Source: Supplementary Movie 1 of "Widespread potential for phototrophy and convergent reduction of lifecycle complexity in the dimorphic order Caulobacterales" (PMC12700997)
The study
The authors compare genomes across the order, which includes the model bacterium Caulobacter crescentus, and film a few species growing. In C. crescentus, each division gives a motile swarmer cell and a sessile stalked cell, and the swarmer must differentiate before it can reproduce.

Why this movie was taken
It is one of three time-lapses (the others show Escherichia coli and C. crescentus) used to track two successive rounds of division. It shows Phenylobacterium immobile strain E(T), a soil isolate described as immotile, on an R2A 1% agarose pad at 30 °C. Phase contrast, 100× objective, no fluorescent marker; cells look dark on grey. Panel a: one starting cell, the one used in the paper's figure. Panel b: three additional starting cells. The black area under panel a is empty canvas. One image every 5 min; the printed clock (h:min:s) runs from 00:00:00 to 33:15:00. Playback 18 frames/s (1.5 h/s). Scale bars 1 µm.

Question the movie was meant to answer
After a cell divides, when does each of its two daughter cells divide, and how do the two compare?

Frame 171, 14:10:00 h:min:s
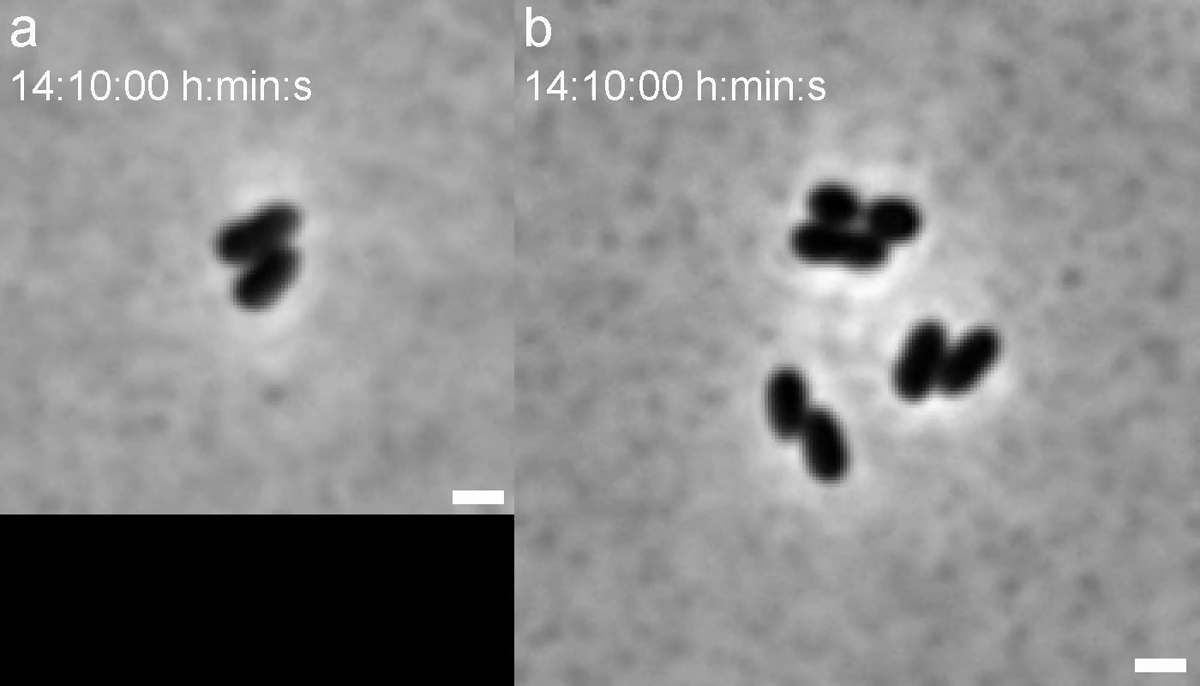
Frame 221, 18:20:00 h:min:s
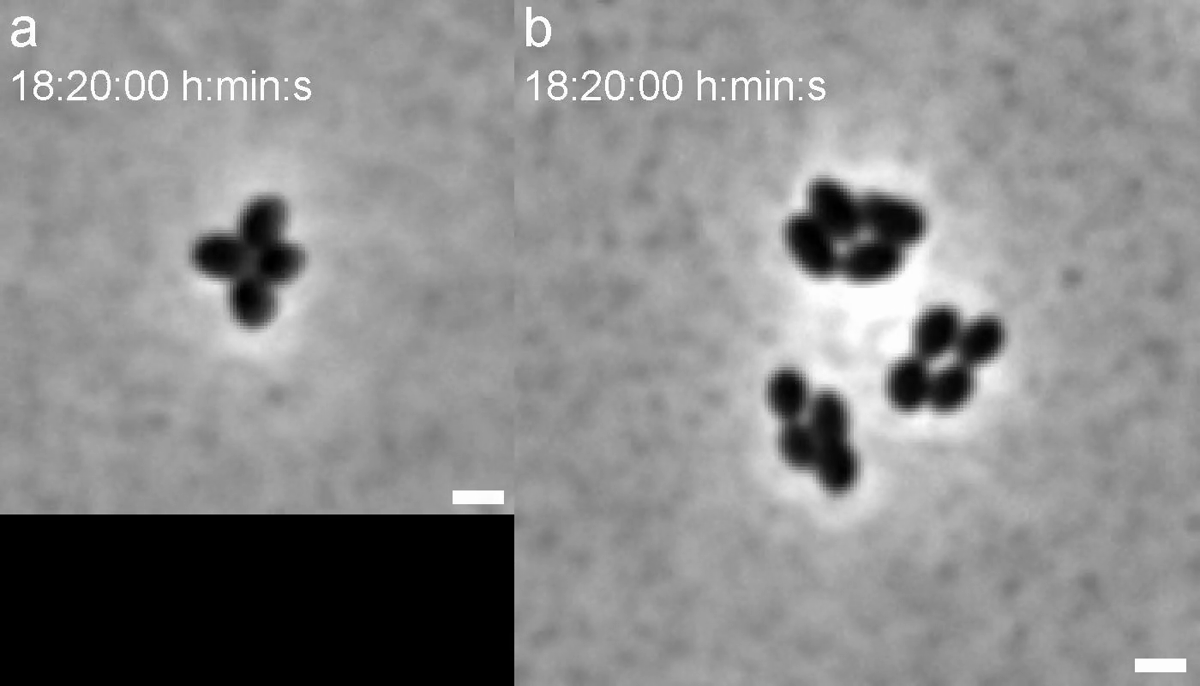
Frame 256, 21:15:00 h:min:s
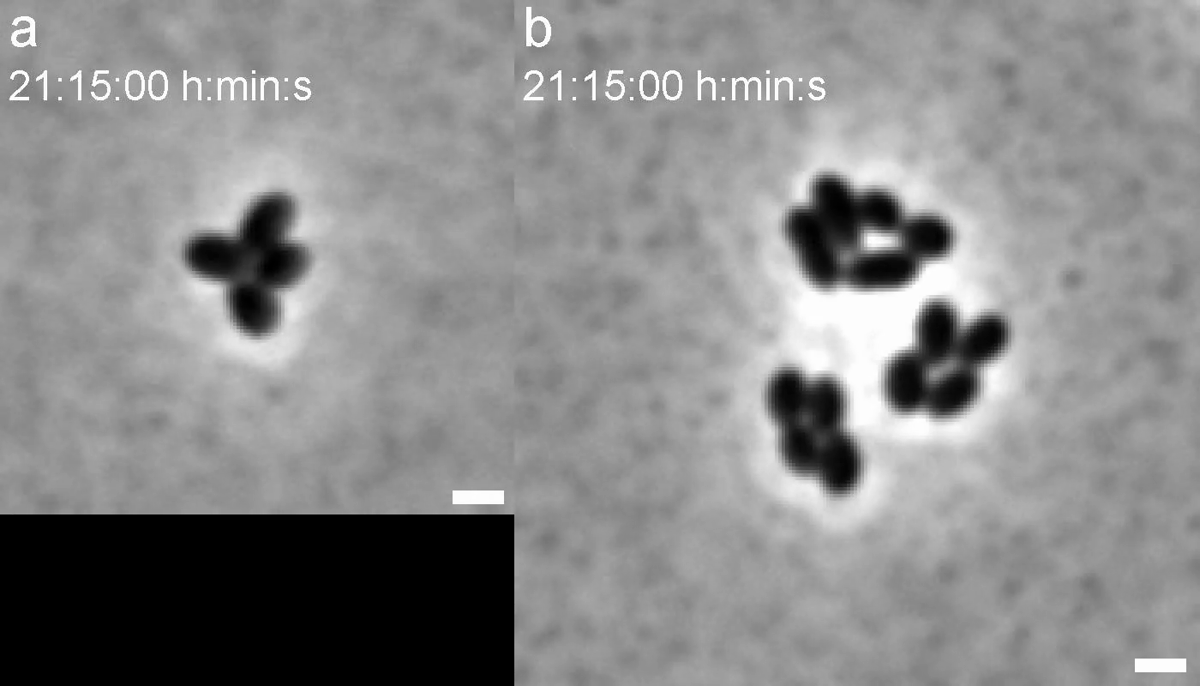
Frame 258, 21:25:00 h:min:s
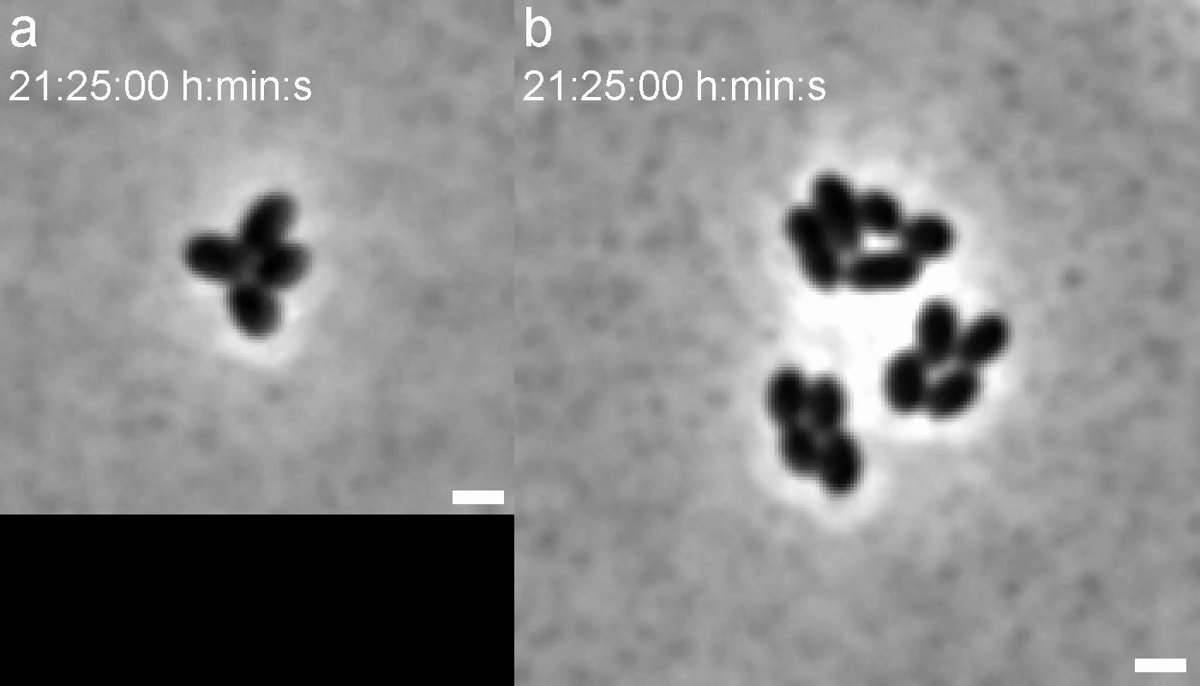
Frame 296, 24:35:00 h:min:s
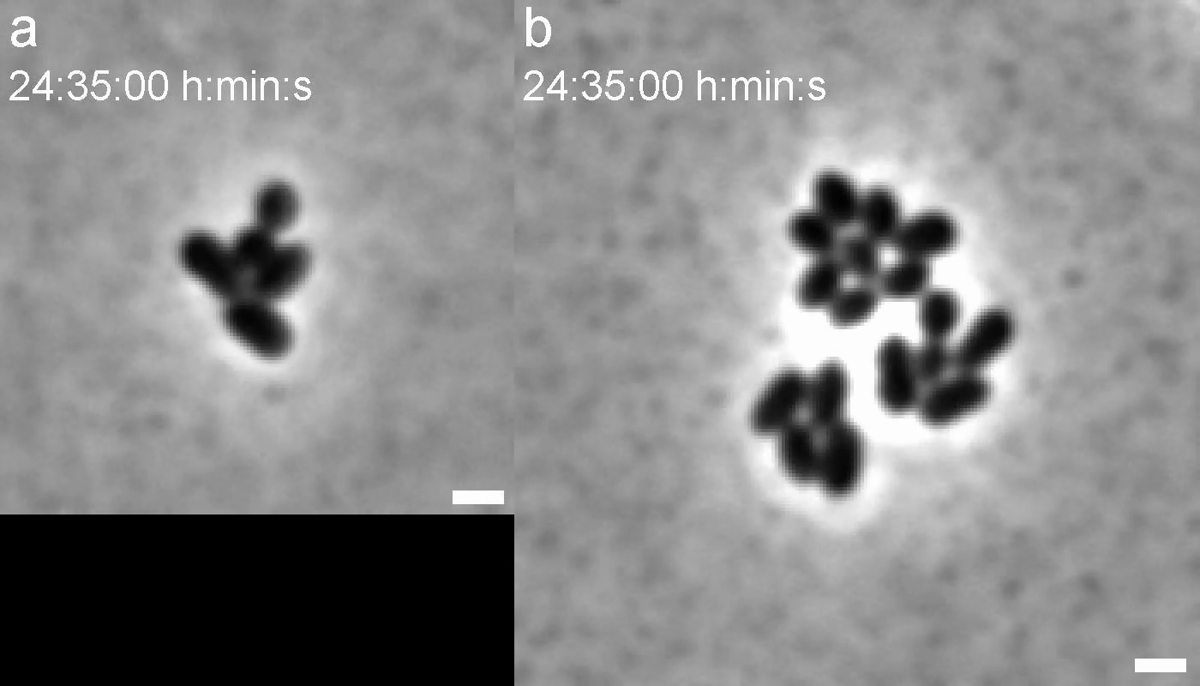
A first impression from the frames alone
Sister division gaps widen from the second to the third round, including under mothers that divided nearly together. Seen, using the times in the notes: second-round sisters reach two lobes about 10 min (right-hand family), 25-30 min (panel a), 50 min (lower-left) and 85 min (upper) apart. In the third round, three of seven measurable pairs are two hours or more apart. The panel a mothers divided within half an hour of each other, yet one daughter pair is about 2.5 h apart and the other nearly synchronous. The right-hand mothers divided about 10 min apart, yet the first third-round divider leads its sister by over two hours. Known: in C. crescentus the swarmer daughter has an obligatory delay at every division. Inference: here the asymmetry looks optional or mixed, present in some sister pairs and absent in others. It could be exposed as the local medium changes, or it could be accumulated noise in size and replication timing. A mixed distribution of sister gaps would differ from both the C. crescentus pattern and a simple symmetric one.

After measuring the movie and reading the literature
Wider later sister gaps look like ordinary scatter
In this small movie of a non-swimming relative of Caulobacter, sister cells divide further apart in the third round than in the second, but the later gaps match the spread the authors already published for 473 second-round pairs, so ordinary cell-to-cell variation after an unusually even start is the likeliest explanation.

What cannot be settled comes first: whether third-round gaps truly exceed second-round gaps needs many families, and this movie has four.

The observation stands in those four. I timed each division by the lasting brightness dip between daughter lobes, checked against montages. Second-round sister gaps are 10, 20, 45 and 100 min. Eight third-round gaps are 40, 50, 75, 80, 100, 125, 140 and 175 min. Three of eight reach two hours at thresholds 5-15, two at 25. The mean gap grows in 4 of 4 families at two thresholds and 3 of 4 at the lowest. The second panel a pair is 40-80 min apart, not clearly near-synchronous.

The interpretation is not supported. The statistics are weak: p = 0.08-0.28 two-sided, although one permutation test gives 0.04 one-sided. The authors' Fig. 3c, 473 second-round pairs of this strain, has a mean asymmetry of 16.0% as read from its bars; the eight third-round pairs average 15.9%. So the third round is typical and the four second-round pairs are unusually tight (7.4%). A widening this large appears in about one in eight random draws. Choice of an even example for panel a, and regression toward the mean, are inferences.

Third-round sisters are no closer than randomly paired third-round cells (1.64 against 1.67 h). This also cuts the other way: if sisters normally resemble each other strongly, three two-hour gaps in eight would be rare (P = 0.02-0.12). The generation-time spread is larger in round 3 while the mean, 9.5 h, is unchanged.

No Caulobacter-like polarity shows. By eye, the old-pole daughter divides first in 4 of 8 third-round pairs; in C. crescentus the stalked cell divides first in 2 of 2 families viewed. Eight pairs cannot exclude a weak bias or a minority class. Fig. 3d has one peak for P. immobile and two for C. crescentus.

In E. coli, one family scored has mothers 1-3 min apart and then a daughter pair 6-9 min apart, at the two thresholds usable there and in the montages. It illustrates rather than proves the point.

The cause of individual gaps is untested: birth-size segmentation failed in touching cells, and crowding and replication were not measured. Even and uneven sister pairs within one lineage are already described for animal cells and E. coli (PMC6478688). What is new is eight third-round timings; a modest generation effect is possible but unproven.

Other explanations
1. Optional or mixed Caulobacter-like asymmetry: about 5%. Against: round-3 gaps form a continuum, 40 to 175 min; Fig. 3c falls off smoothly and Fig. 3d has one peak; 4/8 old-pole first against 2/2 in C. crescentus. Not excluded: 4/8 cannot rule out a weak bias or a minority class, and eight gaps cannot test bimodality.
2. Real loosening with generation, or crowding/nutrient change on the pad: about 13%. For: 4/4 families at two thresholds, larger SD (1.43 vs 0.79 h), one-sided p = 0.04. Against: mean generation time unchanged; round-3 values equal the paper's round-2 population; two-sided p 0.08-0.28; 3/4 families at threshold 5. Neighbour contact and local medium were not measured.
3. Birth size sets the order: unresolved, and not exclusive of ordinary variation. In better-segmented third-round pairs the larger newborn was first in the upper family and lower panel a, but not in the right family; other segmentations fail.
4. Scoring artefact of crowding as the whole effect: about 2%. The two largest open gaps (upper 170-175, right 120-160 min) hold at all five thresholds; panel a falls to 105 at one.

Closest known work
Nearest opened: PMC12700997 (source; passages and Fig. 3): same strain and quantity, second round, 473 pairs. Left over as new: eight third-round gaps, which look like that distribution.
PMC6478688 (passages opened), 'Asymmetric division events promote variability in cell cycle duration in animal cells and Escherichia coli': timing outliers among four granddaughters, i.e. one sister pair uneven and the other not. Differs in species and in permutation testing of many lineages; E. coli showed non-random propagation in one pH condition and not the other (the paper's own passages disagree on which).
PMC9822260 (passages opened): theory and data for interdivision-time correlations of sisters, mothers and cousins. Not Caulobacterales.
PMC6077223 (passages opened): E. coli growth-rate CV 0.1-0.3 and birth-size CV about 0.2. Does not compare rounds.
PMC4694651, PMC11578582 (abstracts only): old/new-pole differences in E. coli.
Searches on P. immobile division and Caulobacterales division timing gave nothing closer.

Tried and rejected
Automatic LoG lobe tracking: peaks fell at cell ends in saturated cells; replaced by hand-placed axes. Birth areas by watershed: unreliable in touching cells. Old-pole-first rule: 4/8, not supported. Slower round 3: 9.49 vs 9.46 h, not supported. E. coli left family: one axis disagreed with the montage, third-round gap not used. E. coli lower-right family at thresholds 10 and 15: bright gaps beside the cells set the dip before division, so mother and daughter timings there are unusable or inflated (third-round gap reads 0; mothers read 20 frames apart); only thresholds 25 and 40 and the montage support it.

